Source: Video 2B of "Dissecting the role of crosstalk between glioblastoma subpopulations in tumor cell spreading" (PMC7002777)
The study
The authors use U87 human glioblastoma cells engineered to overexpress either wild-type EGF receptor (U87EGFRwt) or the constitutively active mutant EGFRvIII (U87EGFRvIII). They ask how the two subpopulations affect each other's movement and the distances between cells, and test inhibitors of signalling proteins.

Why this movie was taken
It is the drug-treated half of a pair; Video 2A is the untreated co-culture. U87EGFRwt and U87EGFRvIII cells were mixed 9:1 on laminin-coated 6-well plates and given 100 nM dasatinib, a Src family kinase inhibitor. Single greyscale panel, apparently transmitted light, labelled "co-culture+Dasatinib"; no colour marker distinguishes the two cell types. Live imaging with a 10x lens, one field of ten, snapshots every 20 min, tracked for 18 h. No clock is printed, and the file has fewer distinct frames than 18 h at that interval would give, so time per frame is uncertain. The scale bar appears to read 100 µm.

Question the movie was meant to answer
How do the cells of the mixed culture move and arrange themselves relative to one another over time in the presence of dasatinib?

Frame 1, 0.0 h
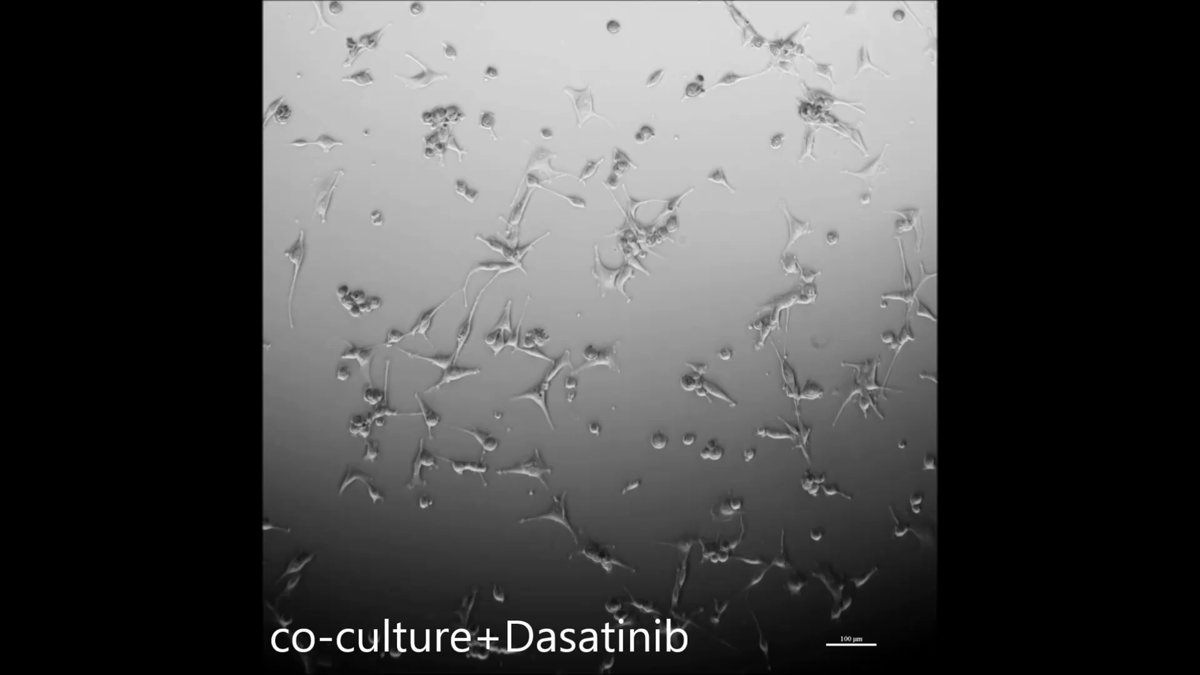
This is a sparse culture of U87 glioblastoma cells on laminin, about nine carrying extra wild-type EGF receptor for every one carrying EGFRvIII, which signals without ligand. The two types cannot be told apart here. U87 cells grip laminin through integrins and crawl by extending actin-driven protrusions, maturing adhesions beneath them, then releasing and retracting the rear. Src family kinases, acting with FAK, drive the turnover of those adhesions and also relay EGFR signals. Dasatinib blocks these kinases, so the experiment asks whether the mixed cells still migrate and how they space themselves, whether spread apart or gathered together.

At this first frame the population is adhered but unevenly spread. Many cells are spindle-shaped or multipolar, with thin processes, some about 100 µm long, that reach neighbours and link cells into open chains. A few are broad and flat, showing firm spreading on laminin. Others remain round, singly or in grape-like clumps, and are probably weakly attached, recently seeded, dividing or dying; one frame cannot separate these. Clustering and chains therefore already exist, and cannot yet be credited to the drug, since how long dasatinib has acted is not shown. Wide bare laminin between groups leaves ample room to disperse.

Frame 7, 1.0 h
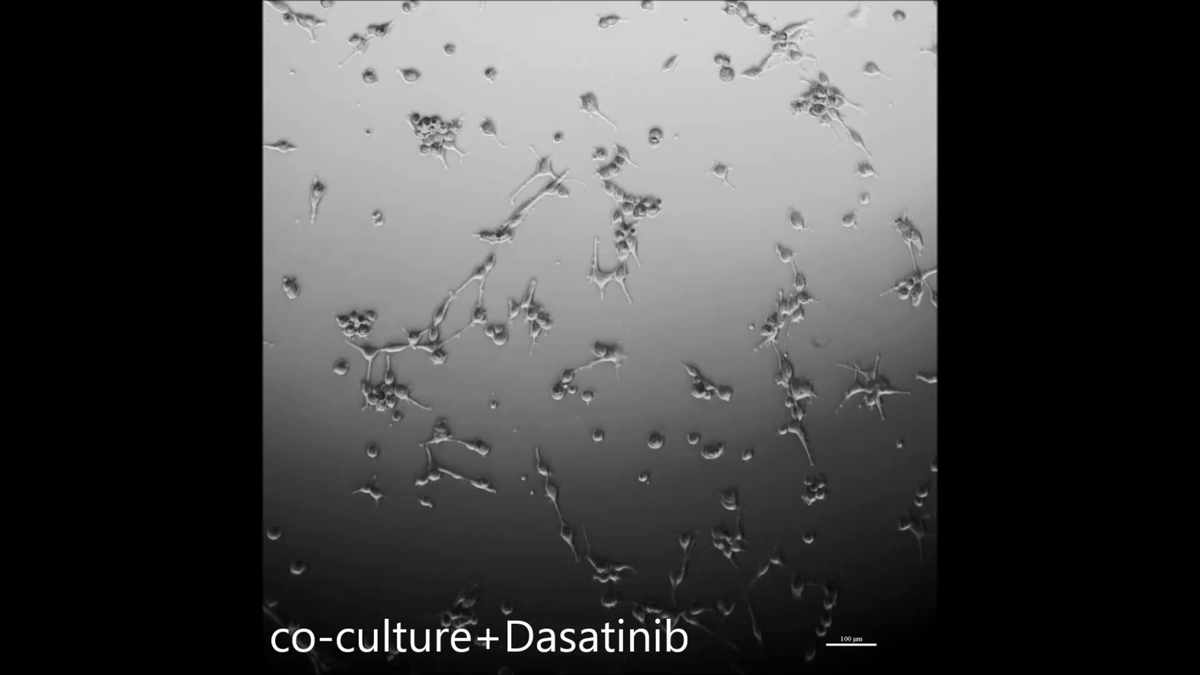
The glioblastoma cells are losing spread area and drawing together rather than dispersing: the area they cover falls from about 25% to 22% of the field. Several broad or elongated cells have pulled in to compact bodies, some keeping one thin trailing process. In the central network, cell bodies have rounded up and sit like beads along straight, taut-looking strands, and the groups in the centre and at upper right have become tight, grape-like clusters. Gaps have opened between some groups, so the cells gather locally while some links in the network are lost.

This pattern fits contraction outpacing protrusion. Src-FAK signalling normally supports Rac-driven lamellipodia and adhesion renewal, so blocking it would probably let actomyosin tension pull bodies toward their remaining anchors and neighbours, perhaps helped by cadherin contacts. In endothelial cells dasatinib also impairs spreading and activates RhoA and ROCK (PMC5387130). Handling stress could contribute, but the untreated companion culture gains covered area over its first interval, from about 15% to 20%, which favours a drug effect without proving it. Movement is not abolished: cells and chains have been rearranged, while many round single cells have neither spread nor moved far, weakening the idea that they were simply newly seeded.

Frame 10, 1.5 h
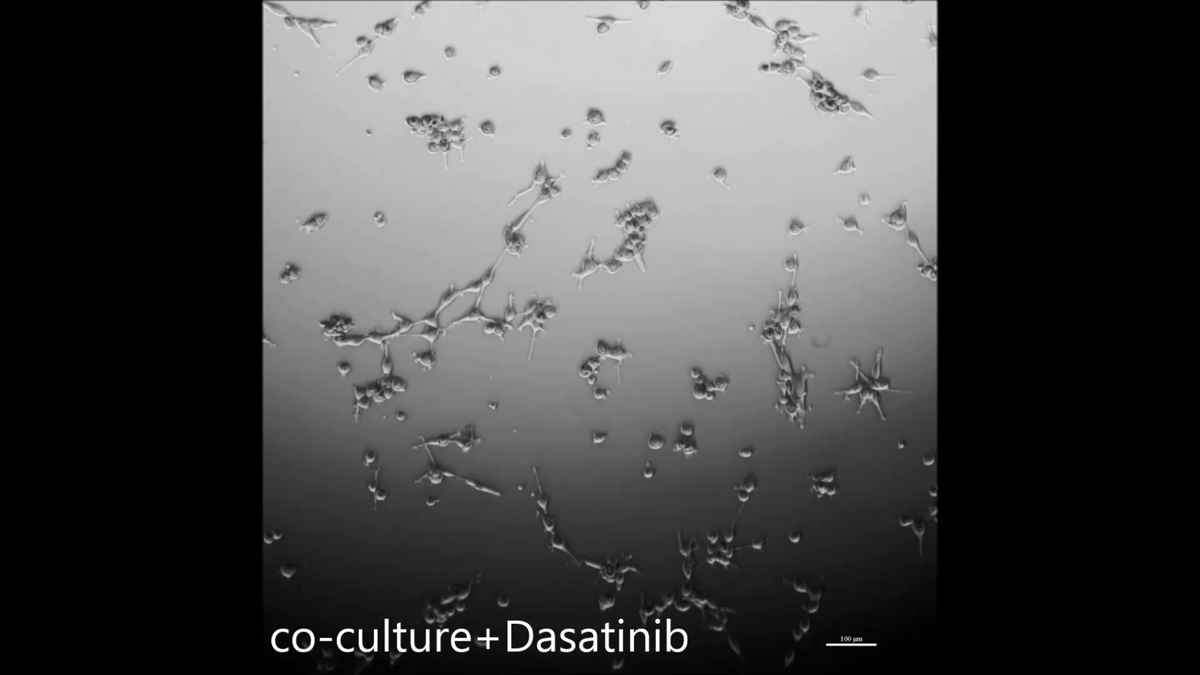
The glioblastoma groups keep contracting into denser aggregates, but they are also making connections. In the centre, a winding chain has split: a short string of about four cells now stands apart, while its former neighbours have packed into a thicker clump still tied to a branched cell. The upper-right cluster has tightened and its long outward processes have shortened. The strand above the left-hand network, separate before, now appears joined to it, so my earlier emphasis on lost links was one-sided.

Tension along adhesive strands probably reels cell bodies toward their neighbours, breaking weak contacts and strengthening others. Some isolated cells have also rounded and lost or shortened their tails, so retraction does not require a neighbour's pull. This fits weakened protrusion under Src inhibition, but does not prove it. Adhesion is not lost everywhere: the star-shaped group at right keeps several long processes anchored on laminin. Which cells carry EGFRvIII remains unknown.

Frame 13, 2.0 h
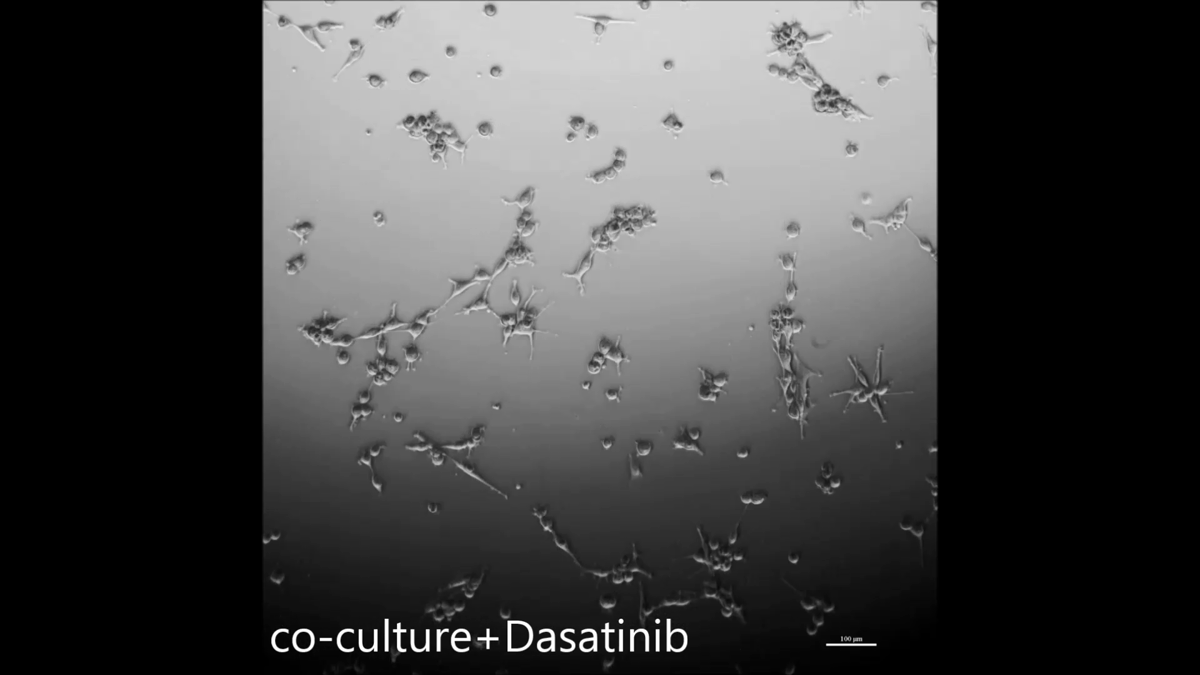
The network is now shortening and coarsening: its strands reel in, and cells pile up at the nodes. On the left-hand network, the uppermost cells have been drawn roughly 50 µm down toward the clump below, so a long bridge has become a short, packed column. The closed loop beneath has opened because its lower strand let go, leaving one cell with a free-ended process. At the right tip, neighbouring cells have merged into one cluster, which nevertheless sends out several long, thin processes.

Actomyosin tension pulling against unequal anchors probably explains this: the weaker contact yields and the stronger one gathers cells. The new processes show that dasatinib, if already acting, has not abolished protrusion. Thin extensions may persist while broad lamellipodia, more dependent on Src-FAK and Rac, are scarce.

Near the top centre, three separate round cells have come together, so my earlier view of round single cells as nearly immobile was too broad. No strand visibly linked them beforehand, suggesting short-range crawling or loose drift.

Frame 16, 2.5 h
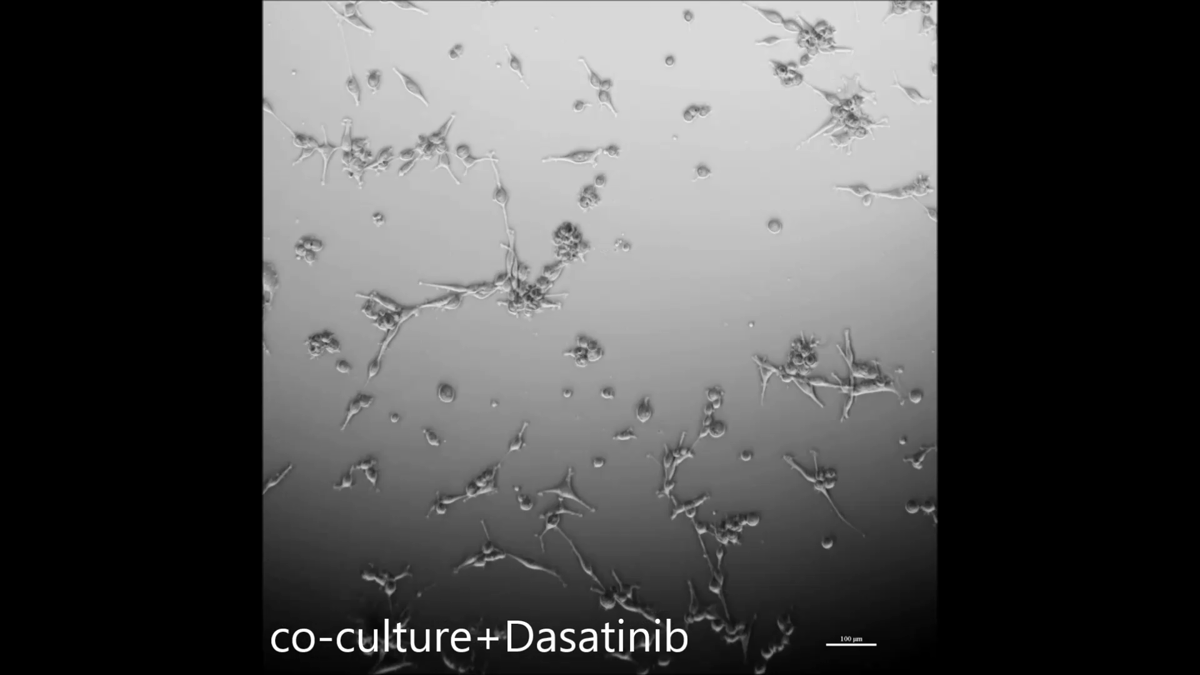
The glioblastoma cells now sit in a very different arrangement that combines dense aggregates with elongation and long-range links. Much recording time is missing just before it: the picture has changed about as much as it usually does over eight or more ordinary intervals, so the steps between were not seen. Several cells near the top are spindles, so contraction has not outpaced protrusion everywhere. A row of cells with processes lies where the upper-left clump was, and a slender cell-to-cell strand ties it to the left-hand network. A rounded aggregate sits beside that network's node. At right, a clump bridged to a branched group lies where the vertical column stood, and a chain connects lower groups.

Thin processes probably found neighbours, adhered and then pulled, which would gather cells while lengthening the links between groups. This is an inference from the end state, because individual cells cannot be followed across the gap. Both protrusion and compaction have nevertheless occurred with dasatinib present. Several small round cells are still in place, so this is the same field and those cells are barely motile.

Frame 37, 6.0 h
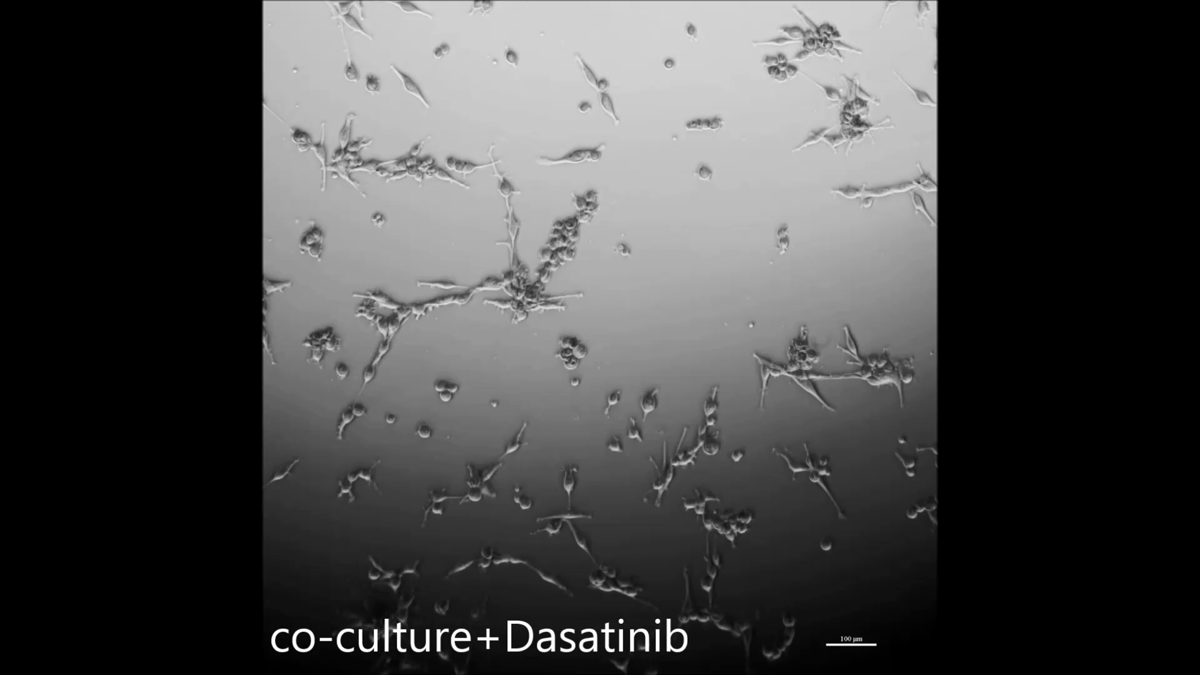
The glioblastoma cells keep consolidating into fewer, denser groups while weak links fail. The round aggregate above the central node has stretched into a packed column, joining a small clump above to the node below, and the upper-left groups have closed into a nearly continuous row. At right, a crossing cell has been drawn toward the end clump, leaving one straight, taut-looking bridge. In contrast, the long lower-right chain has snapped mid-length, and its upper cells now carry free, spiky processes. This supports contractile strands pulling on unequal anchors.

A large round cell right of centre is now a two-cell body, and another at lower left a cluster of three. Division is likely for the first; the second could be an abnormal division or a neighbour joining. If so, dasatinib has not stopped cycling. Some round cells nearby have sprouted short tails, so protrusion persists.

The picture is frozen from 2.5 h until just before 6.0 h, and the change seen here is no larger than that of one ordinary interval. These events therefore probably took well under an hour, and the apparent pause is not a rest by the cells.

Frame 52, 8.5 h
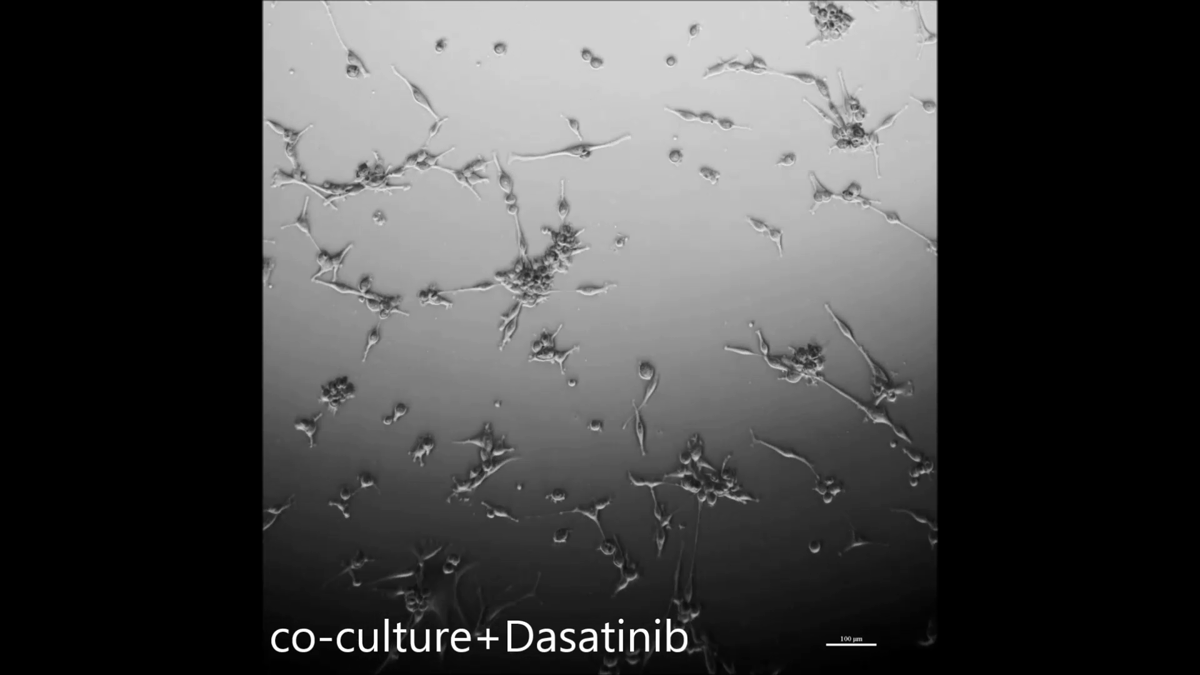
The glioblastoma cells are remodelling their groups in both directions, so clustering is reversible. In the centre, cells withdrew from the thick cord to either end, leaving a long, straight thread that finally parted, with a few cells still on the central side. The packed column above then shortened into the central node. A compact upper-right cluster did the opposite, unrolling into a chain that joined the group below, and the clump below the central node sprouted processes. My picture of steady consolidation was therefore too simple.

Group shape probably reflects a balance: cell-cell adhesion and actomyosin tension compact cells, while grip on laminin and protrusion draw them out. Dasatinib, if active, has not eliminated spreading, though reduced adhesion turnover could still limit dispersal. Broken links are also replaced: the snapped lower-right chain has gathered into the neighbouring clump, and left-edge cells have reached the left node.

Near the top, a spindle pulled in its processes beside the round cell already touching it, and the two now form a rounded pair. This looks like loss of spreading at a lasting contact, rather than division.

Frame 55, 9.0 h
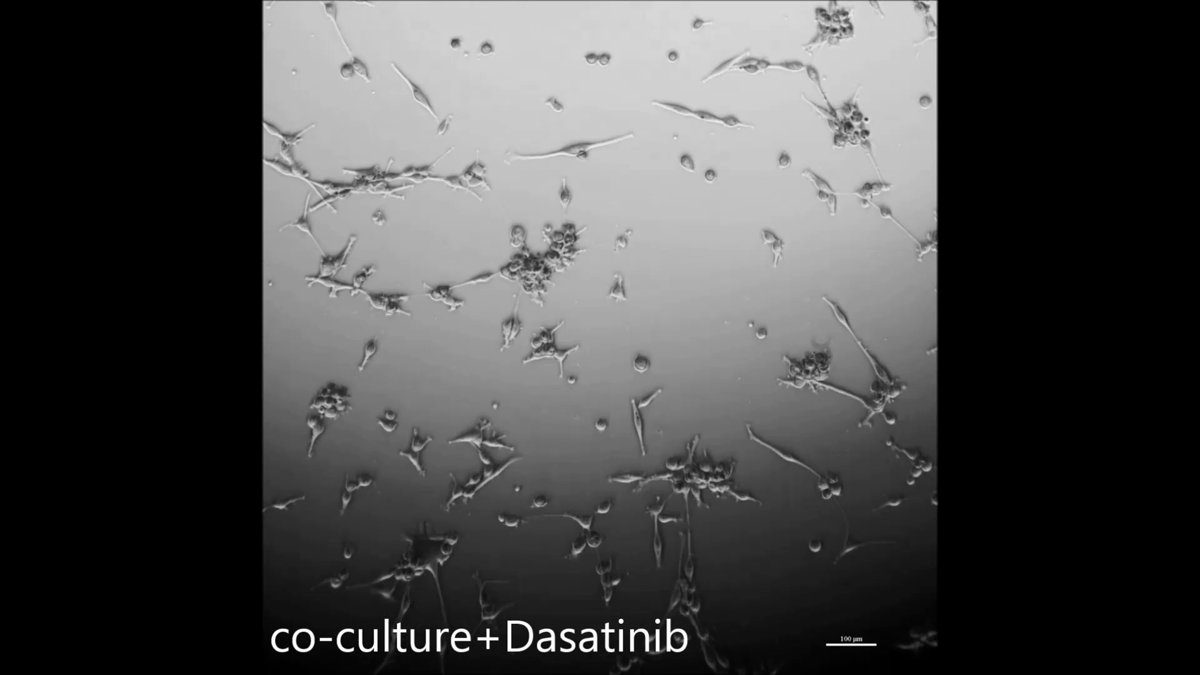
The glioblastoma cells keep exchanging links: tension is pulling attached cells into the nodes while weakly anchored ones break free. The strand of cells rising from the central node has gone, and a large rounded body now sits on the node's upper edge, probably one of its cells reeled in. The spindle tethered to the node's right side has apparently let go and shortened into a small three-cornered cell, and the spindle above is also detached. The right-hand aggregate has lost two arms on its left, with a lone round cell nearby, so an arm can retract or be shed.

Other links are gained. The upper-right cluster now reaches the group below by a thin thread, and the central node's left arm comes very close to the lower-left network. The upper-left clump has drawn out into a bundle of parallel, elongated cells.

Near the lower-left edge a broad, flat cell, several times wider than its neighbours, has drawn in a thin, wide sheet and now stands on long arms with small cells packed against its base. Such wide spreading shows that strong grip on laminin remains possible in dasatinib, yet there is still no general dispersal into the bare laminin.

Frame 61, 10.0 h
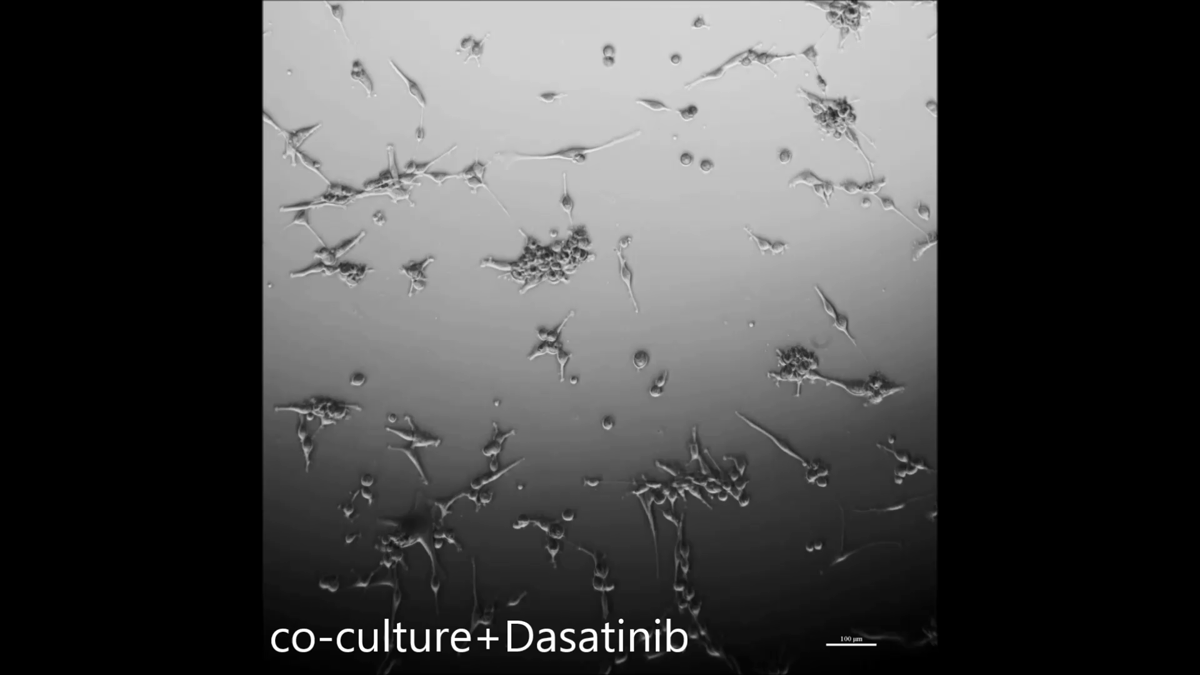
The glioblastoma cells form and lose a long bridge within this interval, showing that new links can be short-lived. The central node's left arm did join the lower-left network into one continuous chain, settling the earlier uncertainty, but it then parted. Cells withdrew to both ends, stranding a small island between them. Tension probably exceeded the strength of the weakest contacts. The node meanwhile took in the large rounded body above it and apparently the tethered cell below.

Elongation continues: the upper-left bundle extends a thin process toward a matching process from the node, without visible contact, and the spindle above is tethered to the node again. At lower left, a grape-like clump flattens and anchors long arms on laminin. On the right, a bridging spindle has let go and become free.

Two round cells near the top met, then sprouted processes, supporting short-range motility. At lower right, one round cell became two smaller ones, probably by division. Dasatinib, if active, thus leaves contraction and protrusion working, though how much each is slowed is unknown.

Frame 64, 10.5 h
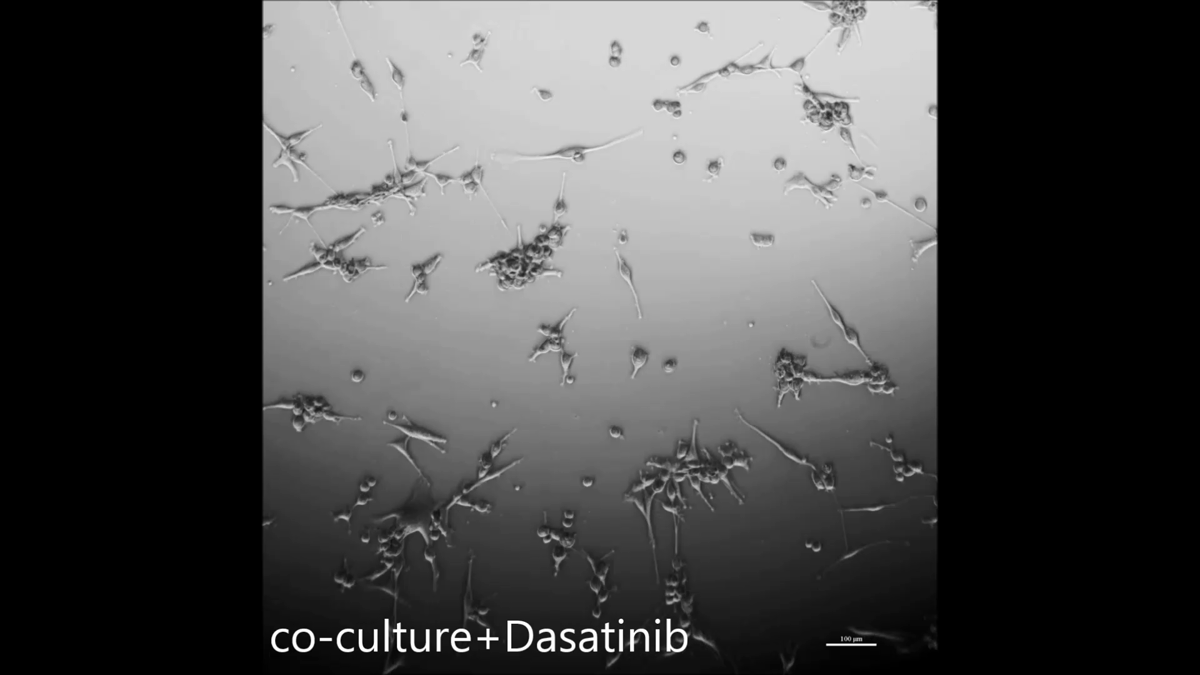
The glioblastoma cells keep reeling side chains into compact groups, but released cells can also reattach. The central node has rounded up and its mass has shifted about 40 µm toward the upper-left bundle; its left arm shortened while thin new processes emerged above and at right. The bundle's own process still stops short of it, so this pull needs no visible link to that bundle. At far left, a hanging string of cells has been drawn into its clump.

On the right, the spindle freed earlier now touches the end of the aggregate, and the upper-right chain has joined the cluster beneath it, while that cluster's lower chain has parted. At lower centre, the column's cells have packed together at one end, leaving a thin strand.

Two small spindly groups rounded into tight bodies as a nearby round cell grew a tail. Cortical tension and grip on laminin probably compete locally, cell by cell; dasatinib's share remains unproven.

